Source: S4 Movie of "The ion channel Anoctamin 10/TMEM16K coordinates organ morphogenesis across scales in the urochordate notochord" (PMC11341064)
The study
The notochord of Ciona is a midline organ of only 40 cells that develops into a tube. The authors use notochord-specific CRISPR/Cas9, rescue constructs, drugs and live imaging to test what the membrane protein Ano10/Tmem16k and calcium signalling do in its development.

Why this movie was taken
It is the negative control for comparison with Ano10 CRISPR and rescue animals. Notochord cells express the calcium indicator GCaMP8f under the Brachyury promoter (brighter when calcium rises). They are filmed in the late stage of tube formation called bidirectional crawling, when the cells have anterior and posterior leading and trailing edges. Single panel; each frame is a sum projection of a confocal volume of 8 to 10 slices. Intensity is shown in false colour, apparently dark blue for low and green to yellow for higher; no colour scale is given. 200 frames, printed clock 0 to 447 s, about 2.2 s apart. Scale bar 60 µm. Which end is anterior is not labelled.

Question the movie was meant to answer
Does calcium in control notochord cells change over time at this stage, and if so, in which cells, where within them, and with what timing?

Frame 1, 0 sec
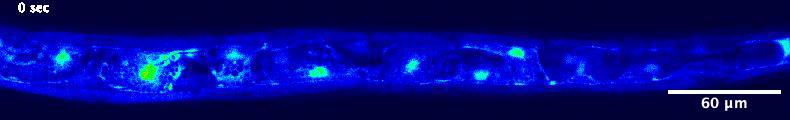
The Ciona notochord is a single file of 40 cells turning into a tube. From earlier work, neighbouring cells open fluid-filled lumen pockets between them, then flatten and crawl both ways along the surrounding sheath, extending an anterior and a posterior edge so that the pockets can meet and fuse. Calcium could coordinate this, since it controls actomyosin contraction, adhesion and ion and fluid transport. Here GCaMP8f, made only in notochord cells, reports calcium in unperturbed animals, the baseline against which loss of Ano10 is judged.

At this moment the cells appear well into the change of shape: a row of compact bright cell centres, probably nuclei with the thick cytoplasm around them, sits tens of micrometres apart, while thin strands of signal run along the flanks of the notochord, as expected of flattened edges pressed to the sheath. The dim spaces between are probably lumen, or cells carrying little indicator. One cell stands out, with granular signal spreading from its centre into its margins; the close-up cell is bright only at its centre. Raised calcium could explain this, but so could uneven plasmid uptake or greater cell thickness in a summed projection. Only change over time within one cell can separate these.

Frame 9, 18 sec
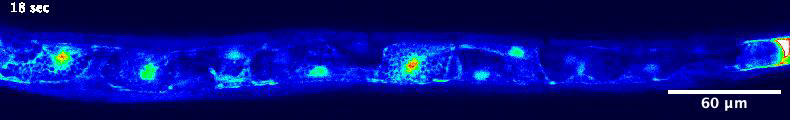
The control notochord cells fire separate, brief calcium transients, so the granular cell noted at 0 s was caught at the onset of one rather than merely being rich in indicator. By 2 s its whole body flares, then it fades to near its starting level by about 15 s. At 9 s a rounded cell at the near end of the field and a faint spindle-shaped cell light up on either side of a neighbour, which itself fires throughout at 11 s, as does a patch on the first cell's other flank. A distant cell begins at an upper margin at 11 s and peaks at its centre by 15 s, and the cell at the far end, the end cell, fires by 18 s, while several cells between stay steady. That argues against a simple wave passed cell to cell along the whole notochord.

In some cells signal appears in thin edges before the centre: in the distant cell, and in the end cell, whose flanking edges around a probable lumen rise slightly at 13 to 16 s. Calcium therefore probably starts in the crawling edges and spreads inward, perhaps amplified by release from ER stores. Fast rise and slower fall fit release followed by pumping, plus indicator kinetics. The flares outline dark round inclusions, probably yolk or vesicles that exclude GCaMP.

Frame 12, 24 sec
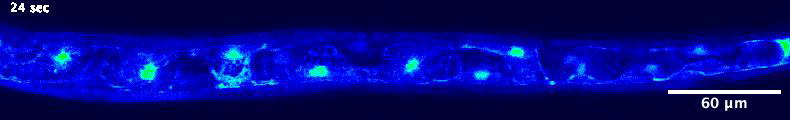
The whole-cell transients now shut off while weaker, more local ones begin. Within about 6 s the end cell drops out of saturation, and the two other flared cells lose their body signal, leaving compact centres. Pumping into the ER and out of the cell probably drives this clearance, with GCaMP kinetics also shaping the fade.

Between these cells, a flat lower margin peaks at 20 s, and the centre above it brightens only by 22 to 24 s as that margin starts to dim. If both belong to one cell, this supports the edge-first order, the lag reflecting diffusion or relayed ER release and slower entry of calcium into the nucleus. Overlapping cells firing in turn would look the same.

The faint cell beside the end cell also responds: a thin edge toward the end cell brightens faintly at 20 s, its centre jumps at 22 s, and a lower edge, its own or that of the next cell inward, strengthens at 24 s. A signal passing from the end cell is possible, but one pair firing in sequence could be coincidence. Most other cells remain steady, so firing is still asynchronous.

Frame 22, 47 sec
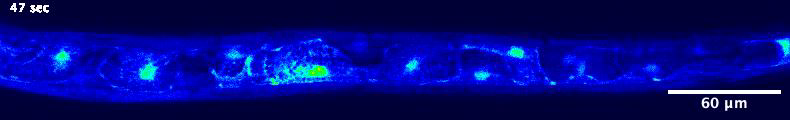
Calcium transients now run through two more cells, in both cases starting at one edge, while the small rise in the cell above the flat margin peaks by about 26 s and fades. In the third cell in from the end cell, the edge toward that end is bright at 24 to 27 s while the centre is faint. By 29 s the centre is strongly lit, by 31 s signal reaches further along the opposite margins, and by 40 s it is near baseline. The end cell and its two neighbours inward thus fire in order (about 18, 22 and by 29 s), which strengthens the case for a local relay, yet the next cell inward stays steady.

Elsewhere, two facing margins of adjacent cells brighten at 40 to 42 s. Only one cell goes on to flare: by 47 s its body and centre are bright, and its far side is still dim. Signalling between neighbours, or a shared mechanical stimulus, could explain the paired margins. The other cell's centre stays quiet, so a local rise probably needs amplification, perhaps ER release, to become cell-wide.

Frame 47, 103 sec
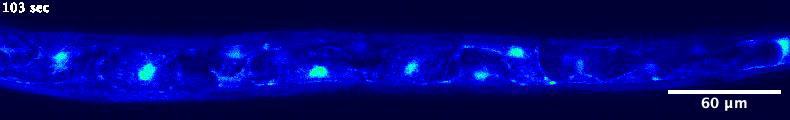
Calcium sweeps across the flaring cell from one edge to the other. At 47 s the side facing its paired neighbour is bright; by 56 s that side has faded while the centre stays near its peak and the far edge lights up. By 65 s most body signal is gone. A moving front with recovery behind it suggests regenerative release, probably from the ER, rather than simple diffusion.

The paired neighbour fires after all, first in its lower margin at 61 to 63 s, then its centre at 65 s, and is near rest by 76 s, so its quiet centre at 47 s was a delay, not a failure. On the flaring cell's other flank a dim cell lights at 70 s. Relay across the shared boundaries is plausible; independent firing is not excluded.

At 79 s a small foot at another cell boundary brightens, by 81 s the adjoining cell's centre is lit, and by 83 s its lower margin glows to a tip about 60 µm from that boundary. This cell lies just inward of the three that fired from 18 to 29 s, none of which clearly flares now, so it needs no trigger from the end cell. The rounded cell at the opposite end of the field is lit at 83 to 90 s. By 103 s all these cells are near rest, but their centres keep differing, probably through indicator level or thickness.

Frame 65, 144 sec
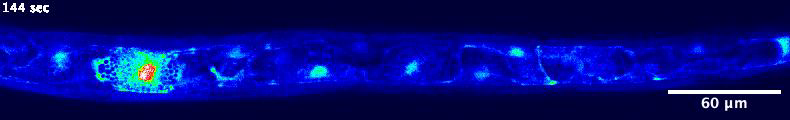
Calcium transients keep arising in scattered cells, at irregular intervals. A cell with a previously dim centre flares at 117 s, strongest at a small patch of one margin and also bright in its centre and thin edges, and is almost at rest by 123 s. Such rapid clearance implies strong calcium removal. By 119 s a strand running down from its patch carries calcium along a neighbour's cup-shaped margin, so at least part of this margin may be the flared cell's own process.

The cup brightens again at 137 to 144 s, now at its opposite limb, while the centre above stays steady. A patch beside that limb lights at 139 s, and at 142 to 144 s the large cell on the patch's other side, last active at 2 s, flares throughout, its centre saturated and round inclusions excluding GCaMP. Limb, patch and cell light in order, which suits a local relay, though chance is possible.

The end cell fires again, its edges at 133 s and its centre at 135 s, about two minutes after its first flare. As at 18 to 22 s, the next cell inward follows, at 139 s, which makes relay between this pair somewhat more plausible. By 144 s cells further in brighten weakly.

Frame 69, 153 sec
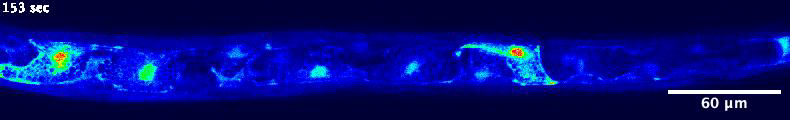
Calcium now crosses two further notochord cells, each time from the side facing a recently active neighbour. Next to the cell saturated at 144 s, a faint spindle along the lower margin lights at 146 s, as at 9 s, probably a separate dim cell. The brighter cell overlapping it begins at its upper margin facing the saturated cell at 148 s, its centre peaks around 150 s, and its far edges, curving round a dark rounded body, fill by 153 s as the first cell clears. The same two large cells fired in this order at 2 and 11 s.

Toward the end cell, a weakly lit cell's centre rises at 146 s and fades by 150 s. The next cell inward brightens at its lower tip on the shared boundary at 146 to 148 s, saturates at its centre at 150 s and lights its opposite thin edge by 153 s. Both fronts move at roughly 10 µm per second, plausible for regenerative ER release.

This strengthens local relay, perhaps through gap junctions, ATP or mechanical pull. Relay remains selective: cells further inward stay quiet, and the cup-shaped margin fades without the centre above it firing.

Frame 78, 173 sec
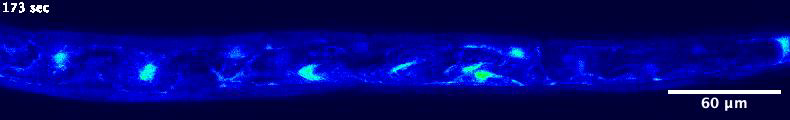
The recently fired cells clear their calcium, and one cell further inward then fires after a pause. The pair bright at 153 s lose most of their body signal by 159 to 162 s, consistent with vigorous pumping into the ER and out of the cell.

The inward neighbour of the cell that saturated at 150 s, crossed on its opposite flank by that cell's thin edge, is still quiet at 162 s. By 166 s its centre and lower margins are lit, so the inward quiet I noted at 153 s was at least partly a delay. The lag is well over 10 s, and the margin facing away from the fired neighbour is bright first, with the facing edge strengthening by 171 s. That fits a slow relay poorly; independent firing is at least as likely.

At 173 s several centres are skewed together, with a doubled outline in the active cell. A tail-muscle twitch during the scan probably caused this, so it should not be read as synchronous calcium firing or crawling.

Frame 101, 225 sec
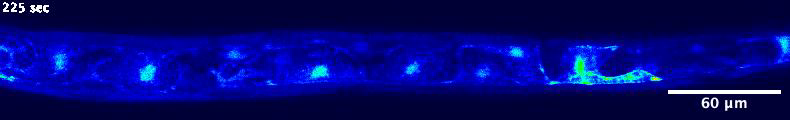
The notochord cells go on firing mostly one at a time, separated by quiet. By 182 s the active cell has cleared and the skewed centres are compact again, which supports a tail twitch rather than calcium or crawling at 173 s.

The neighbour of that cleared cell begins at its upper margin on the shared side at 186 s, fills throughout with its centre strongest at 189 s, reaches its opposite lower edge at 191 s and is near rest by 198 s. It began at this same margin at 11 s. It follows its neighbour's flare by well over 10 s, so a slow relay is possible but independent firing fits as well. Further along, a flat lower margin is bright from 186 to 191 s while the centre above is at rest; that cell's cup-shaped margin and centre light at 195 to 198 s, either edge-first spread or two overlapping cells in turn.

Activity is low at 207 s. At 209 to 211 s the patch beside the cup lights again with the adjoining limb, this time without the large cell beyond it. At 216 s a small spot at another boundary brightens, and by 225 s the cell that flared at 81 to 83 s fires again, filling a thin margin about 60 µm long that curves beneath a dark space, probably lumen. Calcium reaches the margin's far tip, so the flare could regulate adhesion or contraction there.

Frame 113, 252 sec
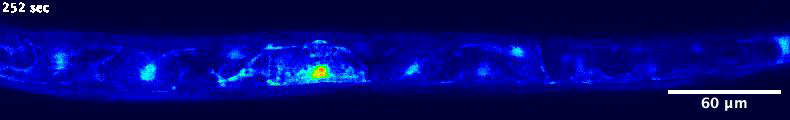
Two runs of calcium firing follow each other, separated by a brief lull. While the cell active at 225 s still glows, the end cell's edges rise at 227 s and it flares at 229 to 231 s, about 95 s after its previous flare and against 117 s before that, so its timing is only loosely regular. The next cell inward lights its centre at 229 to 231 s, and the third its centre and thin lower edge by 231 to 234 s. All three end-cell flares so far have been accompanied or followed within about 4 s by this neighbour, which favours relay inward. The cell further in was already lit, so the run did not start only at the end.

Further in, a dim cell that fired at 70 s lights along both thin edges at 234 s and rests by 238 s. Its overlapping neighbour then lights from the facing lower margin at 243 s; calcium peaks in its centre at 252 to 254 s and reaches the far side by 252 s, about 6 µm per second. The same cell was crossed the opposite way from 47 to 56 s, so its start site can switch ends. That fits regenerative ER release and possible relay. The cup-shaped margin beyond brightens by 247 s, along the strand seen at 119 s and before that front arrives, so it probably started separately.

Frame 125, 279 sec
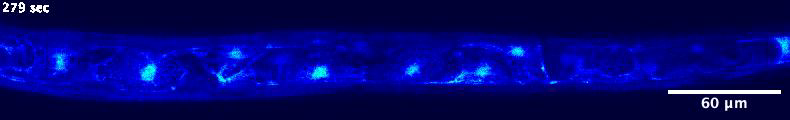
The notochord goes on firing one cell at a time, with transients of unequal length. The cell bright at 252 s stays high to 256 s, then loses most of its body signal by 261 s while its centre fades more slowly, to a compact patch by 265 s. If that centre is the nucleus, calcium probably lingers there because it must leave through nuclear pores before pumps can clear it.

The dim cell on its far side, last active at 117 s, then lights its centre and upper edge at 263 to 265 s and is nearly at rest by 270 s. This could extend the run from cell to cell, but the pause after the front crossed means independent firing fits too.

About 150 µm away, toward the end cell, the dim cell that fired at 146 s flares in its centre and along an upright boundary at 270 s, with quiet cells between. It fades by 274 s. From 276 s a cell further inward lights its lower margin, then by 279 s its centre. It started at this same margin at 164 to 166 s, which hints at a fixed start site. The cell between them keeps a steady centre, which argues against simple contact relay.

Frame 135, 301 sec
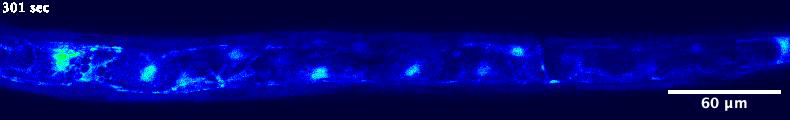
Calcium firing continues at three separate sites. The inward cell whose centre and lower margins were lit at 279 s peaks at its centre at 283 s, with its facing margin and an upper edge lit too, and is back near rest by 290 s.

About 130 µm further from the end cell, two rises overlap at the V-shaped margin. From 279 to 283 s both limbs brighten together with the centre above, a weak flare of that cell. Then, from 288 to 294 s, a flat lower strip brightens while that centre declines, as a similar strip did at 20 and 189 s. The strip is therefore probably a flattened edge of another, overlapping cell, and the V is a meeting place of several cells rather than one cell's private domain. By 301 s it has dimmed and the patch just beyond it lights with a thin margin, as at 139 and 209 s.

Near the opposite end, the faint spindle-shaped cell lights its centre and lower margin at 294 s and fades by 297 s, although its edge tip stays bright. Its overlapping neighbour begins at an upper margin at 299 s and is flaring by 301 s, with cytoplasmic strands around dark inclusions. The short lag matches their order at 9 to 11 s and 146 to 150 s and suits local relay, though one driver acting on both cells remains possible.

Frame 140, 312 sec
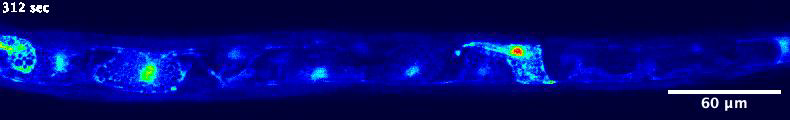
Calcium now runs through three large cells near the opposite end, while a separate transient crosses a cell toward the end cell. In the cell flaring at 301 s, the part facing its neighbour is already dimming at 303 s as the centre peaks and the far edges fill. That neighbour brightens at both tips at 303 s and fires throughout by 306 s; the rounded cell on the first one's other flank lights at 312 s. These two central cells have fired within 10 s of each other in all three of their flares, but this time in reverse order. That supports local relay with no fixed direction, though shared mechanical input remains possible. The patch lit at 301 s sits on the neighbour's far flank, so that neighbour was again bordered by active cells on both sides. The rounded cell occupies a dark space, so dark need not mean lumen.

The separate flare starts at a lower edge tip at 306 s, fills the body at 308 s, peaks in the centre at 310 s and reaches the opposite thin edge by 312 s, nearly 10 µm per second. It began at this same tip at 146 to 148 s. That fits regenerative release, probably from the ER, from a preferred start site. The adjoining dim cell, which lit just before the earlier flare, stays quiet.

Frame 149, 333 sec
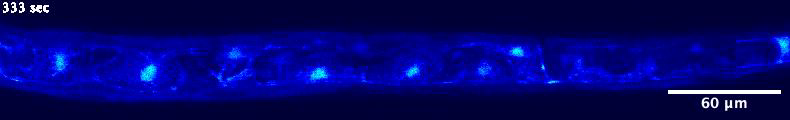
The notochord cells clear their calcium and fall quiet together, although they had fired at different times. In the large cell lit at 312 s, the body has lost most of its signal by 315 s, while the centre settles by about 319 s into a compact oval that then stays steady to 333 s. The slower centre again fits a nucleus that exchanges calcium with the cytoplasm through pores. Its constant glow at rest probably reflects indicator level or cell thickness rather than raised calcium.

The rounded cell at the near end of the field and the cell toward the end cell both stay bright at 315 s and drop sharply by 319 s, as expected of pumping into the ER and out of the cell. In the second, the upright edge and its foot outlast the body, from residual local calcium or simply densely packed indicator.

No cell clearly fires between 319 and 333 s, not even the dim cell bordering that flare. Any relay is therefore conditional, and it can die out.

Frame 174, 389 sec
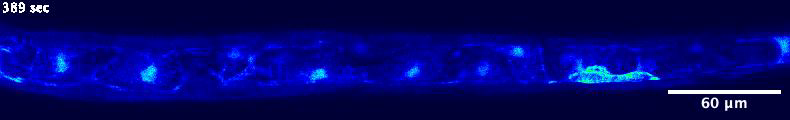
Calcium firing resumes after the lull. One cell lights along an upper margin at 339 s, is bright throughout at 342 s, granular around excluded inclusions, and reaches its opposite lower edge by 344 s. It is the cell that fired at about 15 and 190 s, each time from this same margin, so it probably has a fixed start site. As it clears, the adjoining dim cell lights its centre and thin upper edge at 351 s, and the neighbour on its other flank, which fired at 283 s, rises weakly at 353 to 355 s. That order suits local relay; the next cell inward stays quiet.

Farther from the end cell, a strand along the V-shaped margin brightens at 355 to 357 s, on the course seen at 119 and 247 s. The cell above then fires, its lower margin from 362 s and its centre peaking at 366 s, as at 65 and 198 s, while the patch beside it also lights. At 369 s several other centres are stretched together, probably another tail twitch.

The rounded cell at the opposite end flares at 380 to 384 s. By 389 s the cell active at 81 to 83 and 225 s is bright along its long lower margin beneath a dark space, having started at its far tip at 386 s, the end that lit last at 83 s. Calcium may recurrently regulate contraction or adhesion along this flattened edge, though no crawling is evident.

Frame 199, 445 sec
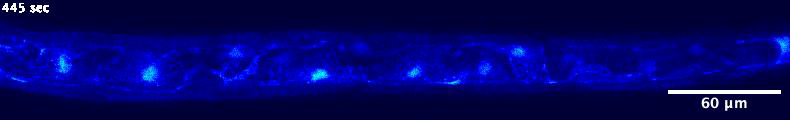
The notochord cells end the recording as they began, firing brief calcium transients. The cell with the long lower margin lights its centre and upper edge at 391 s and is mostly cleared by 398 s. The end cell then flares strongly at 400 to 402 s, in its centre and both flanking edges, and the next cell inward lights its centre at 404 s, with thin lower edges bright at 407 to 409 s. This neighbour has now fired with or within about 4 s after the end cell in all four of its flares (18, 135, 229 and 400 s), so relay inward from the end cell is likely. It goes no further: the third cell's centre stays at rest, unlike at 29 and 231 s.

After a quiet spell, the dim cell on the long margin's other side fires in its centre and rounded body at 436 s, sharply bounded by an upright cell border, and has largely cleared by 440 s. Its flare leaves the long margin dark, which supports that margin belonging to a separate cell. At 438 s another dim cell about 110 µm further inward flares with steady cells between, probably independently.

At 445 s a short lower edge brightens between two steady centres, too late to know whether it would spread. These control cells therefore retain recurrent calcium activity, often edge-first; what it does for crawling is not shown here.

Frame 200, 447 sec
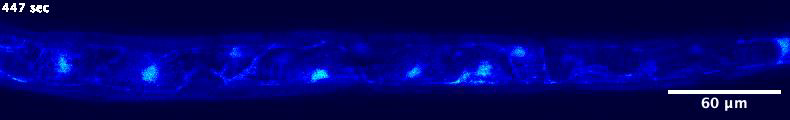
The short edge that brightened at 445 s proves to be the start of a transient: in a single 2 s step, calcium spreads from it into the adjoining cell's body and centre. At 445 s only the thin tip was bright and the centre was at its resting glow. By 447 s the strongest edge signal has moved inward, calcium climbs a sloping strand toward the centre, which is clearly brighter, and the lower margin beneath lights up in patches. This is the cell that fired at 168 and 283 s and weakly at 355 s, and it again begins at the lower margin facing away from the end cell, so calcium probably has a preferred start site there.

The front covers roughly 15 µm, or about 7 µm per second, matching earlier crossings and again suggesting regenerative release, probably from the ER, rather than diffusion alone. The cell's far side is still dim, and the centres on both sides stay steady, so no neighbour visibly triggered it. Recording stops before the calcium clears, leaving this last flare as another edge-first example in control cells.

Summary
Ciona notochord cells form a tube by opening lumen pockets, then migrating both ways along the sheath as they flatten (PMC7661463). In this control animal, GCaMP8f reports brief, recurrent calcium transients in individual cells. A granular cell is caught near the start of its flare at 0 s and has cleared by about 15 s. Others fire at 9 to 31 s, 45 to 70 s, 81 to 90 s, 117 s and 133 to 171 s. Later flares include a cell with a long thin margin (81 to 83, 225 and 386 to 391 s), neighbouring cells at 301 to 312 s, and the end cell (18, 135, 229 and 400 s). Activity lapses at 319 to 333 s, and a new flare is spreading at 447 s. Rapid rises probably reflect entry or ER release, and clearance within about 5 to 15 s reflects pumping plus indicator kinetics. Steady bright centres are probably nuclei and thick cytoplasm; their slow dimming is probably bleaching. No crawling or lumen fusion is evident in these 447 s.

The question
The movie answers largely: calcium changes in nearly every cell in view, about 17, most firing two to four times. Repeats mostly come about 1.5 to 2.5 minutes apart, without a fixed period, and cells are not synchronous overall. Compare rest at 103 s with flares at 225 and 312 s. Calcium often appears in a thin edge, then the body and centre (11 to 15 s, 306 to 312 s, 445 to 447 s). Anterior is unlabelled, so leading and trailing edges cannot be assigned. Summed projections blur overlapping cells, 2.2 s sampling limits timing, and one control cannot reveal Ano10's role.

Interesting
First, calcium crosses cells at roughly 5 to 10 µm per second, and some cells start at the same margin every time: one at 11, 186 and 339 s, another at 164, 276, 353 and 445 s. Others switch ends (47 versus 243 s; 81 versus 386 s). This suggests regenerative ER release from preferred but not obligatory sites; I am moderately confident. Faster single-plane imaging with IP3-receptor or ryanodine-receptor block, or removal of external calcium, would separate release from entry.

Second, some neighbours are coupled. The cell beside the end cell fired with it or within about 4 s after it in all four flares, and two large cells at the other end fired within 10 s of each other three times out of three, in either order. Adjacent cells overall fire together more than when each cell's timing is shifted at random, but that excess is no longer clear without the end cell and one of the large cells. Local relay through gap junctions, ATP or mechanical pull is therefore likely in places, not general; a shared driver is possible. Single-cell uncaging and gap-junction block would test it.

Third, the V-shaped margin looked like one local calcium domain but lights in at least four patterns: a strand (119, 247, 355 s), a limb with a neighbouring patch (139, 211 s), a flat strip (20, 189, 292 s), and with the centre above (65, 198, 366 s). Several overlapping crawling edges probably meet there. Mosaic membrane labelling would identify the owners; imaging actomyosin alongside calcium would test whether these rises act on contraction or adhesion.

